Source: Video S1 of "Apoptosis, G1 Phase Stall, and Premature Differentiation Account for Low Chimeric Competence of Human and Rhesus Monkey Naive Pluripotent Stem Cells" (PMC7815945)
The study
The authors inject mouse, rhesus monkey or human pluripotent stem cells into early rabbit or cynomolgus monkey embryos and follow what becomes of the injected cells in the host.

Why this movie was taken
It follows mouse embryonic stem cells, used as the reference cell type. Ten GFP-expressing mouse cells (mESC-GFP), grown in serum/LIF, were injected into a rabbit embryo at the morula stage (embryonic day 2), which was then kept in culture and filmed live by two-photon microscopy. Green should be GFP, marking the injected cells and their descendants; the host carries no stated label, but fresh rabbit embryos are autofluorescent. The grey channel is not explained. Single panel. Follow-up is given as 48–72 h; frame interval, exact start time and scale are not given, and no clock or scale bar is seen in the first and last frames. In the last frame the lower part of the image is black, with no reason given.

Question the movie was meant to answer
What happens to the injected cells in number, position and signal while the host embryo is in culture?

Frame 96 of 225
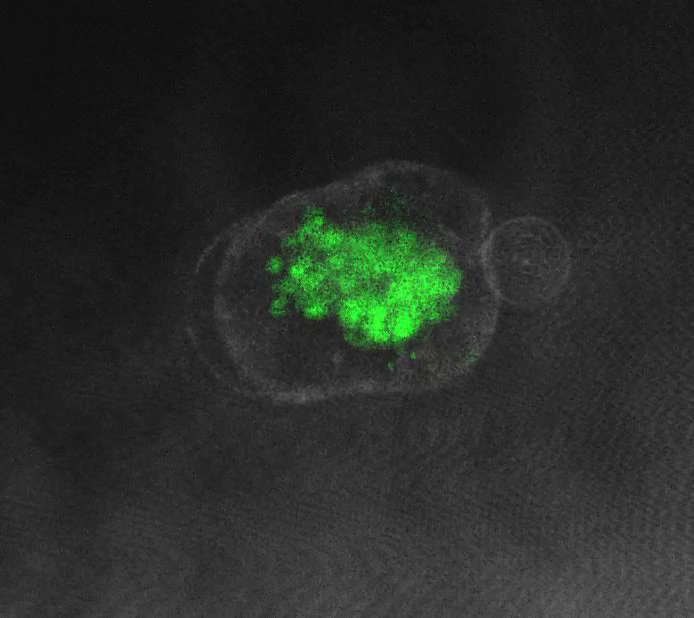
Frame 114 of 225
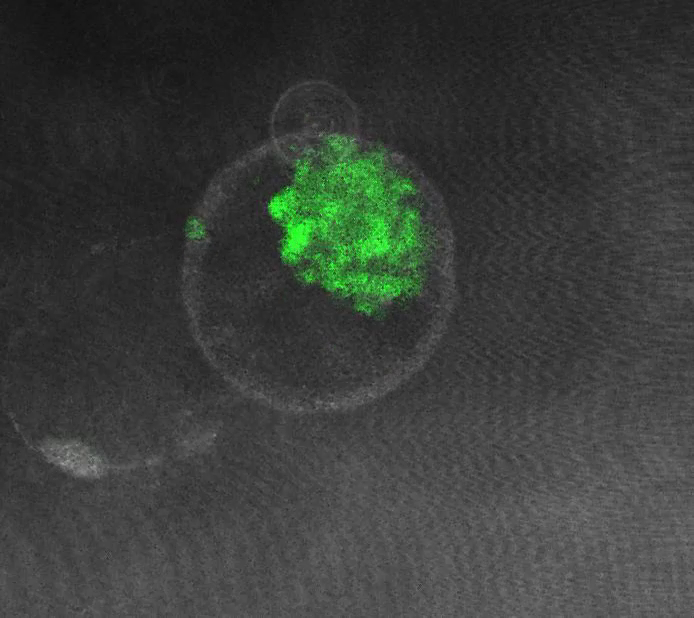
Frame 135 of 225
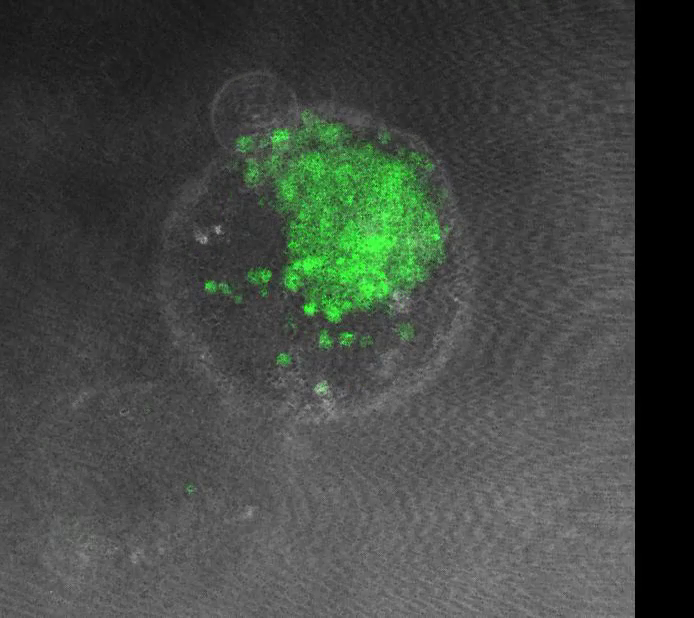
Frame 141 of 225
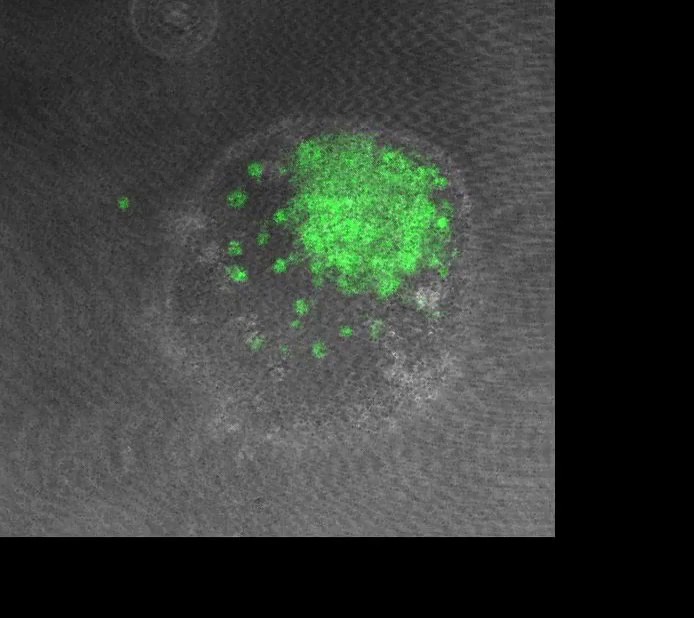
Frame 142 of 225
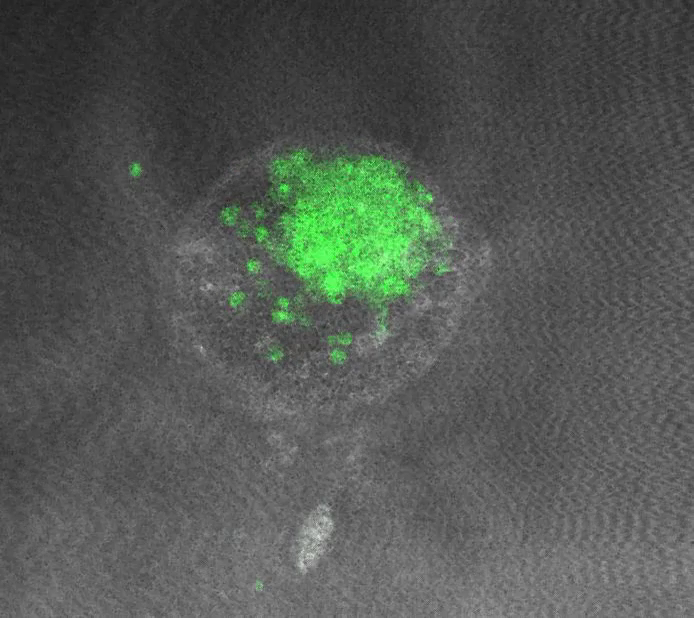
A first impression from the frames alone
No separate host inner cell mass can be seen; donor cells occupy its apparent place. Frames: with the cavity open, the only obvious inner mass is GFP-positive, with only a thin GFP-negative wall elsewhere. Known: a rabbit blastocyst normally has an inner cell mass, and in mouse hosts injected ES cells can crowd host cells out of the epiblast (PMC12273629, cited in the notes). Inference: host inner cells may be displaced, eliminated, intermingled in the GFP-poor patches of the mass, or simply out of plane or too dim beside GFP. Earlier notes asked only whether donor position resembled an inner cell mass, not what happened to the host's own.

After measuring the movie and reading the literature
Rabbit inner cells hidden, probably not lost
In this movie the injected green mouse cells form the only clear lump inside the rabbit embryo, but whether unlabelled rabbit cells lie within or behind that lump cannot be seen, and the few stained embryos shown in the paper do contain surviving rabbit inner-lineage cells beside the mouse cells.

What cannot be tested comes first. The film has no host label, depth or scale, so host inner cells cannot be counted in the one filmed embryo, and no other movie has mouse donors.

A rabbit blastocyst should carry an inner cell mass. Here the only clear inner lump is green. Outside the green area this holds up: in 10 of 10 frames the largest GFP-negative bright patch covers at most 0.74% of the embryo's disc, while a pasted-in lump gives 1.9-3.9% in 10 of 10. The same test finds grey inner clusters in 8 of 8 frames of mmc5, less securely in mmc4, and hardly separates mmc7. So a separate host mass of that contrast, lying in the uncovered region, is unlikely.

Under the green area the film is nearly blind. GFP covers 35-64% of the measured interior, and the grey channel rises only 2.0-6.5 levels over the cavity within the donor mass. One measurement hints at something: the unlabelled band inside the wall is slightly brighter on the donor side in 10 of 10 frames. A thin host layer, out-of-focus donors and the droplet cannot be told apart.

The reader missed a compact GFP-negative lump in a thin bag left at lower left. It looks rather like an inner cell mass, and a bag full of nuclei beside another blastocyst in Fig 7A shows that such bags may hold many cells. Yet the lump is already outside the embryo's wall at frames 97-98, and two rhesus-cell movies leave a similar shell behind. Excluded cells or debris are the better guess; nothing labels them.

The paper's stained embryos speak against general loss. GFP-negative SOX17+ cells accompany the donors in 2 of 2 displayed E5 and 3 of 3 displayed E6 SOX17-stained embryos. At E6, 1 of 1 displayed embryo has a broad host SOX2+/OCT4+ disc around a small donor patch. At E5, GFP-poor SOX2+ or NANOG+ cells appear at the donor rim in 2 of 2, a less certain reading. These are chosen examples, not counts, and SOX17 shows endoderm rather than epiblast.

Partial crowding remains possible. The nearest paper opened, PMC12273629, shows it in mouse hosts with the same ten-cell dose. Whether it occurs in rabbit is left open, and this movie adds only the question.

Verdict: absence of a separate mass confirmed only outside the green area; displacement or elimination not supported; host survival is partly displayed in the source figures. Low interest.

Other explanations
(a) Partial crowding of host epiblast (about 35%, can coexist with the best explanation). For: same ten-cell dose reduces host epiblast in mouse; no separate host mass seen. Against/untested: no host counts or uninjected controls; SOX17+ cells equally fit normal endoderm.
(b) Complete loss of host inner mass in this embryo (about 8%). For: 10 of 10 frames negative with a working positive control. Against: GFP-covered area unreadable; stained embryos.
(c) The lump in the lower-left bag is the host inner mass (about 12%). For: compact, lens-shaped on a wall, GFP-negative; Fig 7A TL2i embryo #6 shows a small bag beside a blastocyst packed with DAPI+ nuclei, so such bags can hold many cells. Against: already outside the embryo's own wall at frames 97-98; mmc5 and mmc7 leave a shell with bright material too. Preferred reading: excluded cells or debris in the shed coat (about 65%, unlabelled, hence untested); rest unknown.
(d) Focus or display alone: unlikely, as wall and donor mass remain clear in all 10 measured frames.

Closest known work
PMC12273629 (opened), nearest: ten mouse ES cells in 8-cell mouse embryos reduce host epiblast and raise primitive endoderm. Same dose and similar stage; differs in host species and has host counts. What is left as new: only an untested question, whether this crowding happens in rabbit hosts; the movie does not answer it.
PMC12134177 (opened in passages): rabbit iPS cells in rabbit embryos, donor/SOX2 scoring; no host-loss test in passages read.
PMC11727677 (opened in passages): SOX2 specific to ICM/epiblast in rabbit.
PMC6053354 (abstract only): donor replacement of host epiblast in mouse, Activin A.
PMC7813684 (abstract only): over 42% of expanded bovine blastocysts have fragments outside the embryo under the zona.

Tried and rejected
A check comparison circles were misplaced and are replaced by a check. My earlier statement of 'no consistent excess' under the mass was wrong: the inner band is slightly brighter on the donor side in 10 of 10 frames, though bleed or the droplet could cause it. My earlier statement that a similar host mass could simply be missed is narrowed to the GFP-covered area, because spike-in and mmc5 show it would be found elsewhere. Automatic lump readings at 101-104, 114, 119-120, 123, 126-133 and 140-141 are not used: walls or frame edges merged, or the lump was broken or lost. Fig 7 gave no host count.

